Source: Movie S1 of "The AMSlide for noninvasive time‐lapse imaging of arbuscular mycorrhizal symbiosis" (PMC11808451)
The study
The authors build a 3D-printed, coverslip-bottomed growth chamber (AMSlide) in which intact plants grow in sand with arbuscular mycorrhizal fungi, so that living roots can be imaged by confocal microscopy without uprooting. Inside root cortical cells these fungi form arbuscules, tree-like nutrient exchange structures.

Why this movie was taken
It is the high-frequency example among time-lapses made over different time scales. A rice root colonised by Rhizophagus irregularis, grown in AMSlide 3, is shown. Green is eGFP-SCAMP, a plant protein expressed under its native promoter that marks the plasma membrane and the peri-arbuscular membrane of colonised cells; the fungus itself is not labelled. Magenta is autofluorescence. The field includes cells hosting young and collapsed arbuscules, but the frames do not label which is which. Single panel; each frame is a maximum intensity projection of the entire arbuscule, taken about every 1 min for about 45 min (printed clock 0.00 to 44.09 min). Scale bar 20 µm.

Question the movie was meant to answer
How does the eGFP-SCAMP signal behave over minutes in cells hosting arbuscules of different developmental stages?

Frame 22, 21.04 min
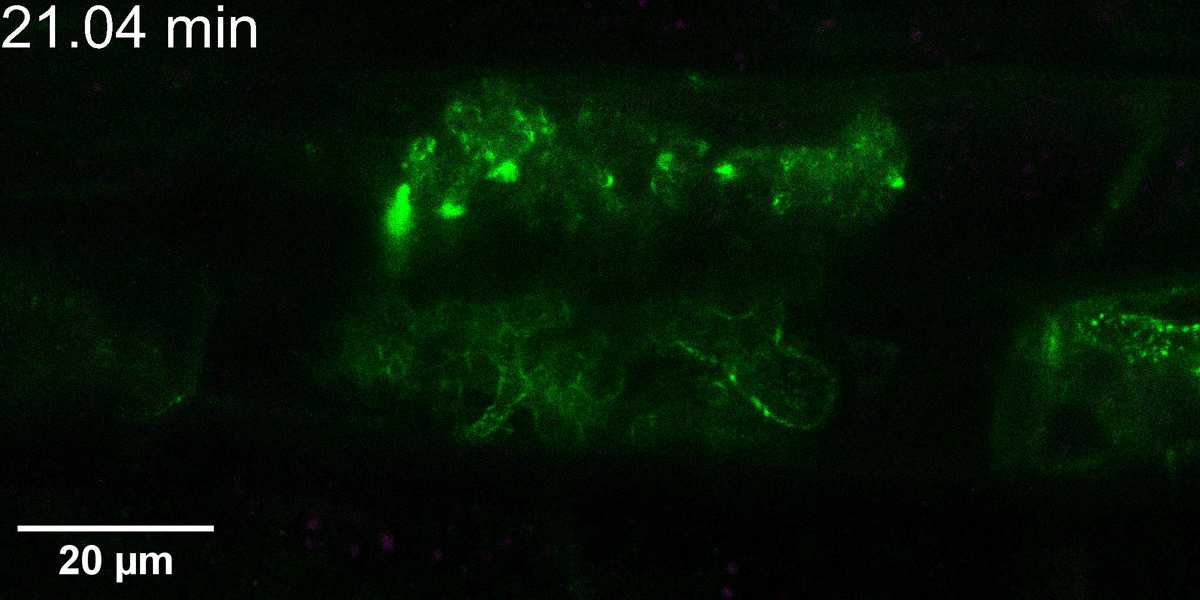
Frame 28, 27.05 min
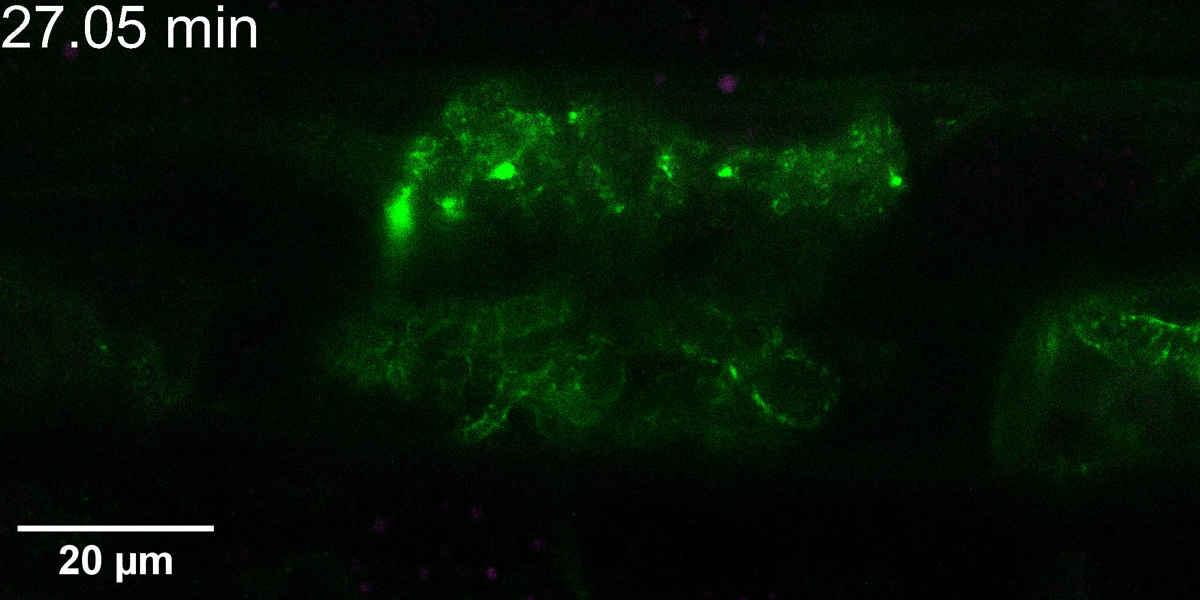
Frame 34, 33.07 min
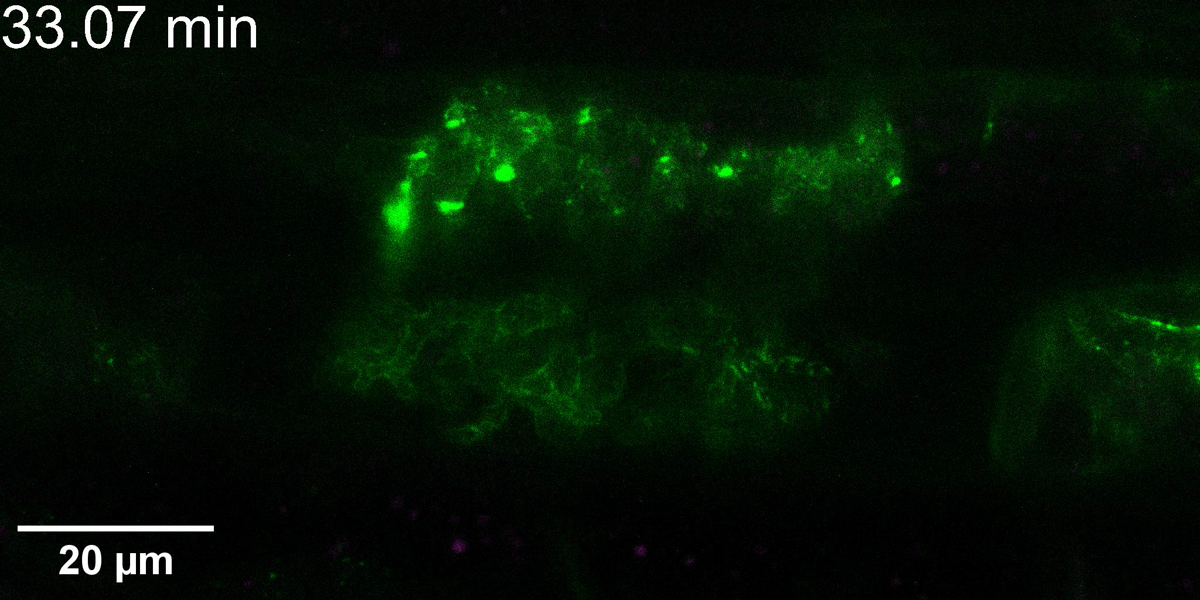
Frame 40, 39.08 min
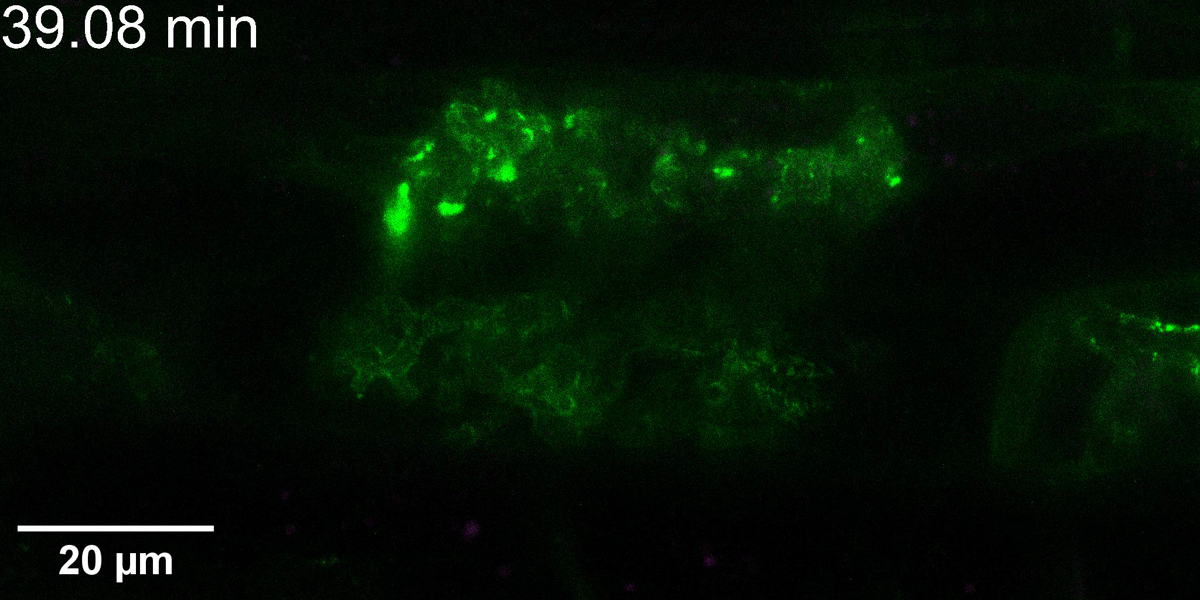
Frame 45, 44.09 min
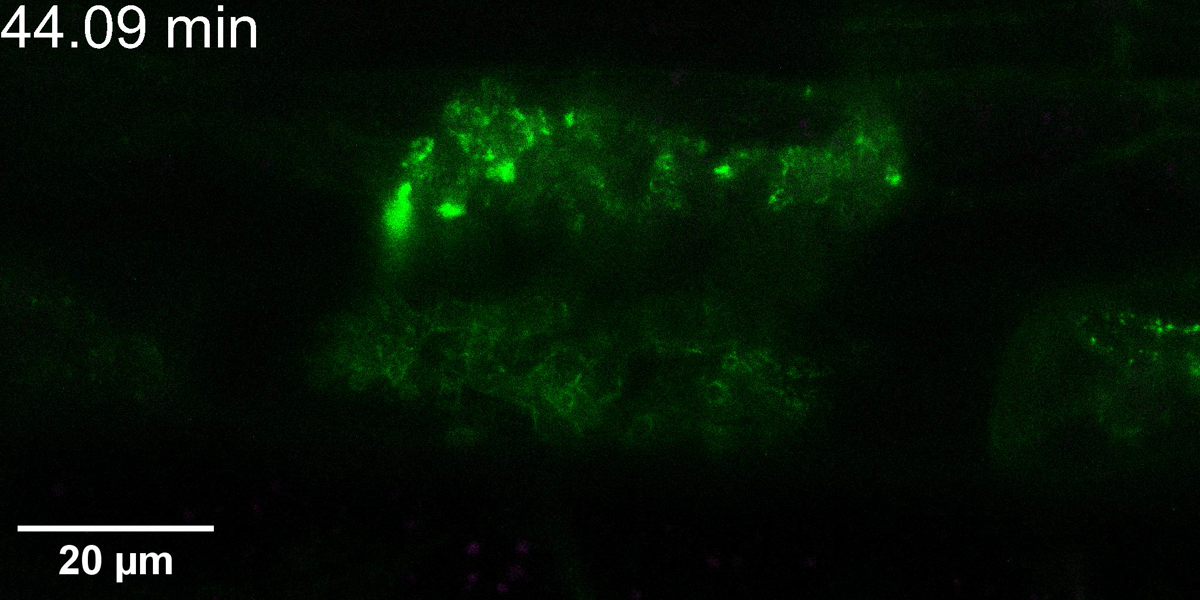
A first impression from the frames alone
One or two eGFP-SCAMP puncta stay fixed for about 14 and 7 min while neighbouring puncta rearrange each minute. Seen: a punctum on the pocket's lower outline at 30 min is at the same place, within about half a micrometre, in nearly every displayed frame to 44 min. A second, further along the lower side, holds from about 35 to 42 min. The notes recorded only five minutes of stillness. Known: free Golgi and endosomal bodies in streaming cytoplasm normally move micrometres within seconds. Inference: these are tethered sites on or beside membrane bounding a fungal branch, such as vesicle docking sites, membrane contact sites, stable patches or early fine-branch points. Repeated occupation of one site by different vesicles would look the same at one-minute sampling.

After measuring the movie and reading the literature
Still spots whose on-off timing looks like sampling
In one movie, three glowing spots in a fungus-hosting rice root cell stay put for many minutes, but their coming and going follows a roughly 21-minute recurrence seen across most of the field, probably because the sample drifted through widely spaced focal planes, so the durations cannot be read as vesicle docking times.

What cannot be tested comes first: there are no raw stacks, no stated plane spacing and no vesicle or fungal marker. The stillness below is seen; its cause is inferred, from one movie.

Three SCAMP-positive spots in the far-right cell keep their place for many minutes. The first reader's long-lived punctum is really two: A, on the pocket's lower outline, in frames 26-39, and B, about 0.9 µm away, which rises from frame 34 and takes over. Both are resolved in frames 36-39. C is still in frames 34-45. None moves more than 0.2 µm in its late spell. Neighbours are not reshuffled each minute: 73% have a match within 0.3 µm a minute later, against 4% by chance.

All three sites had been lit before: A in frames 9-14, B in 13-23, C in 10-19. I therefore compared every frame with every other. In 7 of 8 sub-regions, covering about four cells, the image resembles itself again after 20-23 minutes; the dim rest of the far-right cell does not. In the collapsing arbuscule the match reaches 0.92, against about 0.56 at 8-12 minutes, and 68% of puncta positions recur at 21 minutes against 26% at 11. All five regions tested go the same way, but the pocket only just (39% against 35%), and a neighbouring spot, C2, does not alternate.

A period shared by cells at different stages points to the microscope. Slow drift through coarse planes would do it: when the drift equals one plane spacing, the projection shows the same material again. A simulation tuned to this period reproduces the pattern; fine planes do not, and oscillating focus gives crossing diagonals. The data are not clean: three of six regions show intermediate retracing, so oscillation stays possible, and sharpness follows the cycle only in the pocket.

So the 14- and 7-minute durations should not be read as docking times. If A, B and C are the same objects on return, they last about 30 minutes or more, but that is untested. They could be bodies, patches, branch tips or folds, or sites refilled by new vesicles. Vesicle pauses known for cellulose synthase last 60-90 seconds.

The paper reports mobile puncta and strands, with no dwell times in the passages read. Its Fig. 3A panels are 10 minutes apart, near half the recurrence; whether that affects the arrowed puncta was not tested. Fine-step stacks with axial correction, at about one frame per second, would settle it.

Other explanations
1. Tethered vesicles, docking or contact sites (about 0.1 as the cause of the dwell times). For: stillness of 3 of 3 spots; A and B lie along the outline. Against: onset and loss fit a recurrence seen in 7 of 8 sub-regions; no marker. Static pauses of cellulose-synthase vesicles last 60-90 s, but that is another cargo and cell type.
2. Site re-supplied by successive vesicles. For: 3 of 3 sites are reoccupied. Against: reoccupation comes about one field-wide period later. Not excluded at 1-min sampling.
3. Edge-on fold, branch tip or stable SCAMP patch. For: A sits on a continuous line in frames 25-35. Compatible with the best explanation; cannot be separated from a vesicle here.
4. Periodic z oscillation (e.g. temperature cycling). For: retracing score up to 0.15 in the round-structure region. Against: low in the collapsing, young and pocket regions. Also an artefact.
5. Coordinated cellular rhythm. Against: similar period in about four cells, including one with a collapsing arbuscule. Not formally excluded without stacks.
6. Chance overlap of dense puncta. Against: 73% match against 4%.

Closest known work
Nearest: PMC11808451 (opened) - same movie; reports mobile puncta, not still spots or the recurrence. What is left beyond it: a measured stillness of three spots and a caution on timing.
PMC13282384 (opened, parts): same eGFP-SCAMP reporter and AMSlide; SCAMP spots in late-collapse cells, strong signal at branch tips; sampled at 2 h and 24 h, no minute-scale dwell in what I read.
PMC8745698 (opened, passages): cellulose-synthase vesicles pause 60-90 s at the plant plasma membrane; different cargo and cell type, much shorter.
PMC5853478 (opened, passages): Golgi bodies in Arabidopsis leaf; medians of 0.34 and 0.57 µm quoted for displacement, recordings of 50 frames at 0.9 frames/s, so 'micrometres within seconds' is not universal; no minute-long SCAMP site.
PMC7145992 (listing only): SNAREs and delivery to the periarbuscular membrane.
PMC7318612 (listing only): z-motion artefacts in time-lapse, a recognised general problem; other system and method.

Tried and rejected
Duplicate frames, saturation and lateral drift as the cause: rejected. Chance overlap: rejected. Sinusoidal z: less favoured, not excluded (3 of 6 regions have intermediate retracing scores). Sharpness as a focus measure: follows the cycle in the pocket only, so it neither proves nor refutes focus change. Clump-centroid test: uninformative, threshold too high. Principal-component phase: steady in the collapsing-arbuscule regions (about 616 and 652 degrees), not in the round-structure or left-cell regions. Other movies: peaks in two are looping/cross-fades, not evidence; root tip has none. Whether the paper's arrowed mobile puncta are affected was not tested.

